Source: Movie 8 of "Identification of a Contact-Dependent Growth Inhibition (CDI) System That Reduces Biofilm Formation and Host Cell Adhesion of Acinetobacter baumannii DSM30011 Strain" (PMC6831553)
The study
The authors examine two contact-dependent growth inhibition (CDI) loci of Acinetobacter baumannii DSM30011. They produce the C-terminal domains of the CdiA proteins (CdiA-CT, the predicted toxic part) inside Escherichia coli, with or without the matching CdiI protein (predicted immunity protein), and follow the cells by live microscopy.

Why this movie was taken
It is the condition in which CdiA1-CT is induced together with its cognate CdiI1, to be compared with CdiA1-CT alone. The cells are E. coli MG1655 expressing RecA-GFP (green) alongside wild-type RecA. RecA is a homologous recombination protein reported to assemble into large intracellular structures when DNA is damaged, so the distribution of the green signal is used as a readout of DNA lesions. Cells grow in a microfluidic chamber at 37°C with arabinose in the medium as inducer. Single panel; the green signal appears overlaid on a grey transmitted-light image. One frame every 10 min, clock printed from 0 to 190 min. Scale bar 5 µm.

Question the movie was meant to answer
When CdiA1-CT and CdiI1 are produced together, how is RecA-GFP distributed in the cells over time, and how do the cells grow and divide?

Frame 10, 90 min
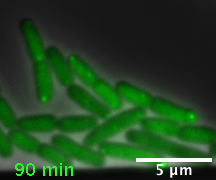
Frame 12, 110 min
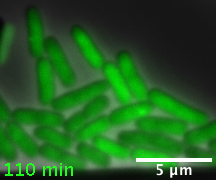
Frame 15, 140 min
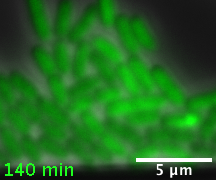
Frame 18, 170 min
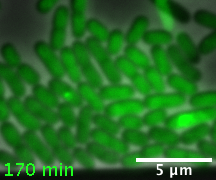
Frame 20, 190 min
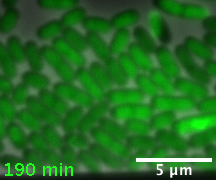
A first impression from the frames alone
RecA damage-like state is confined to one half of a cell before division and inherited by one daughter only. Seen: a cell diffuse at 110 min shows several RecA-GFP patches in one half at 120 min. After division one daughter holds an intense assembly, while its sister is only faintly mottled at 130 min, then diffuse, and divides by 170 min. Known: RecA assembles on single-stranded DNA, and SOS can delay division through SulA. Inference: the asymmetry arose before the cell separated, so one of two already segregated chromosomes, rather than the shared cytoplasm, probably carried the problem. A toxin excess affecting the whole cell would be expected to hit both halves. Alternatives are a one-sided aggregate or uneven plasmid partition at division.

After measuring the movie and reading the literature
Lopsided RecA cluster goes to one daughter
In one E. coli cell making a toxin and its antidote, the DNA-repair protein RecA gathered in the half that became one daughter, which brightened and was not seen to divide, while its sister divided, although a granddaughter on that "clean" side later showed a brief bright RecA cluster too.

RecA coats single-stranded DNA at breaks or stalled copying and switches on the SOS response, which raises RecA and delays division. The tests that would show this here (DNA marker, SOS reporter, z-stack, empty vector, shorter intervals) do not exist for this movie, so cause and mechanism stay untested.

What is seen is one lineage. In the grey channel one cell at 120 min becomes two sisters by 130 min. At 120 min green patches lie mainly in the right half (axis peak 174 versus 128). The right daughter then carries an intense assembly to 190 min, inside one outline that is in focus from 160 min. Its mean signal rises from 149 to at least 202 while the sister lineage stays between 108 and 133 (hand-placed boxes, clipped pixels). The sister divides by 170 min. The bright daughter is not seen to divide, but it crosses the frame edge.

Several measurements went against the reading. At 180 min a granddaughter on the clean side forms a compact assembly, gone at 190 min, so "one daughter only" holds to 170 min. The midcell green dip at 120 min matches that of the sister one frame before its own split, and the outline narrows from about 9.5 to 7.5 pixels, so the septum may already have been closing. The half-to-half ratio, 1.23, ranks third among 29 cell-frames. Of four lopsided events measured in this movie, the target alone has a lasting assembly; in two others the focus is gone in about ten minutes, and in two the sisters also differ in brightness. The whole sequence repeats in 0 of 3 other RecA-GFP movies. Movie 6 shows by eye a brief assembly in one of two fresh sisters, but my profile did not detect it.

A local lesion on one segregated chromosome is my best guess, at about 50%. That a toxin excess should strike both halves is weak reasoning, because rare lesions can be random under a shared cause. No role for the toxin can be shown.

The passages and figures I read (Figs 3 and 4; supplement text) do not report this. The paper says RecA-GFP formed no spot or bundle for CdiA1-CT, although spots are visible in Movies 6 and 8. The image of Supplementary Fig. S2 was not opened. The nearest paper opened, PMC5862497, shows DNA loss in one daughter at division, recurring in the lineage, in recB mutants. What is left as new is a single RecA-GFP lineage in a recombination-proficient strain.

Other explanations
1) Division compartments already closed or closing at 120 min, then a lesion in one of two finished cells (about 20%). For: dip and width pinch like the sister one frame before its split. Against: no grey gap at 120 min. This removes 'before separation' but not DNA damage.
2) Toxin/immunity imbalance, including uneven plasmid partition (about 15%). For: two plasmids; the 180 min event in the sister lineage would fit a family-wide imbalance. Against: the source paper reports no DNA damage from CdiA1-CT; foci already occur at 0-30 min. The first reader's argument that excess toxin must hit both halves is weak, since rare lesions can be random even under a shared cause (inference).
3) DNA-free or one-sided RecA aggregate (about 10%). For: compact, stays in one cell; no DNA stain. Against: R28A allele; not at a pole at 130 min and later; the rest of the cell also brightens.
4) Chance pick among lopsided RecA events (overlaps 1-3). For: A, B and C. Against: in A and B the focus is gone in about 10 min, whereas the target lasts at least 60 min.
5) Floating cell or optical artefact (<5%). Against: followed in one outline through in-focus frames 17-20.

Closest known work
Nearest opened: PMC5862497 (passages). Same: a DNA fault arises at division in one daughter only and recurs in the lineage. Differs: recB mutants, terminus locus markers, no RecA-GFP assembly; the authors infer these breaks do not occur in wild type. Left as new: one RecA-GFP lineage in a recombination-proficient strain, cause untested.
PMC6028544 (passages): transient central RecA focus, median 1.5 min, at an induced replication-dependent break. Differs: short, central.
PMC6363387 (passages): RecA storage structures versus DNA-bound bundles; no lineage asymmetry in the passages read.
PMC12607911 (opened, part read): CDI DNase delivery among kin gives SOS in a subpopulation when toxin outnumbers immunity. Differs: delivery, flow cytometry; no match for RecA foci or daughters.
PMC8443446 (abstract; text search gave no match): repair between segregated sister loci in 15±5 min.
Not opened, abstract only: PMC5638614 (one-daughter terminus loss in recB), PMC6959608 (repair delays division), PMC2994835 (heterogeneous LexA-regulated expression).
In 10 searches of titles and abstracts I did not find the same case; that is not proof of absence.

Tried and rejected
Not sisters: rejected by the grey channel. Overlapping cell: rejected. Extreme half-mean asymmetry at 120 min: not supported, third of 29 cell-frames; some long 70 min objects may be merged or about to divide. Other daughter stays clean: rejected at 180 min. Asymmetry clearly before septation: not established. Repeat in Movies 3, 4, 6: 0 of 3 for the whole sequence; the Movie 6 axis profile missed the visible spot, so it cannot count as a negative or as a measured positive. In Movie 4 the peak-in-window values (241-247, near saturation) follow the brightest pixel, not a verified lineage. A patch at one cell end in Movie 4 at 90 min was not followed into daughters.

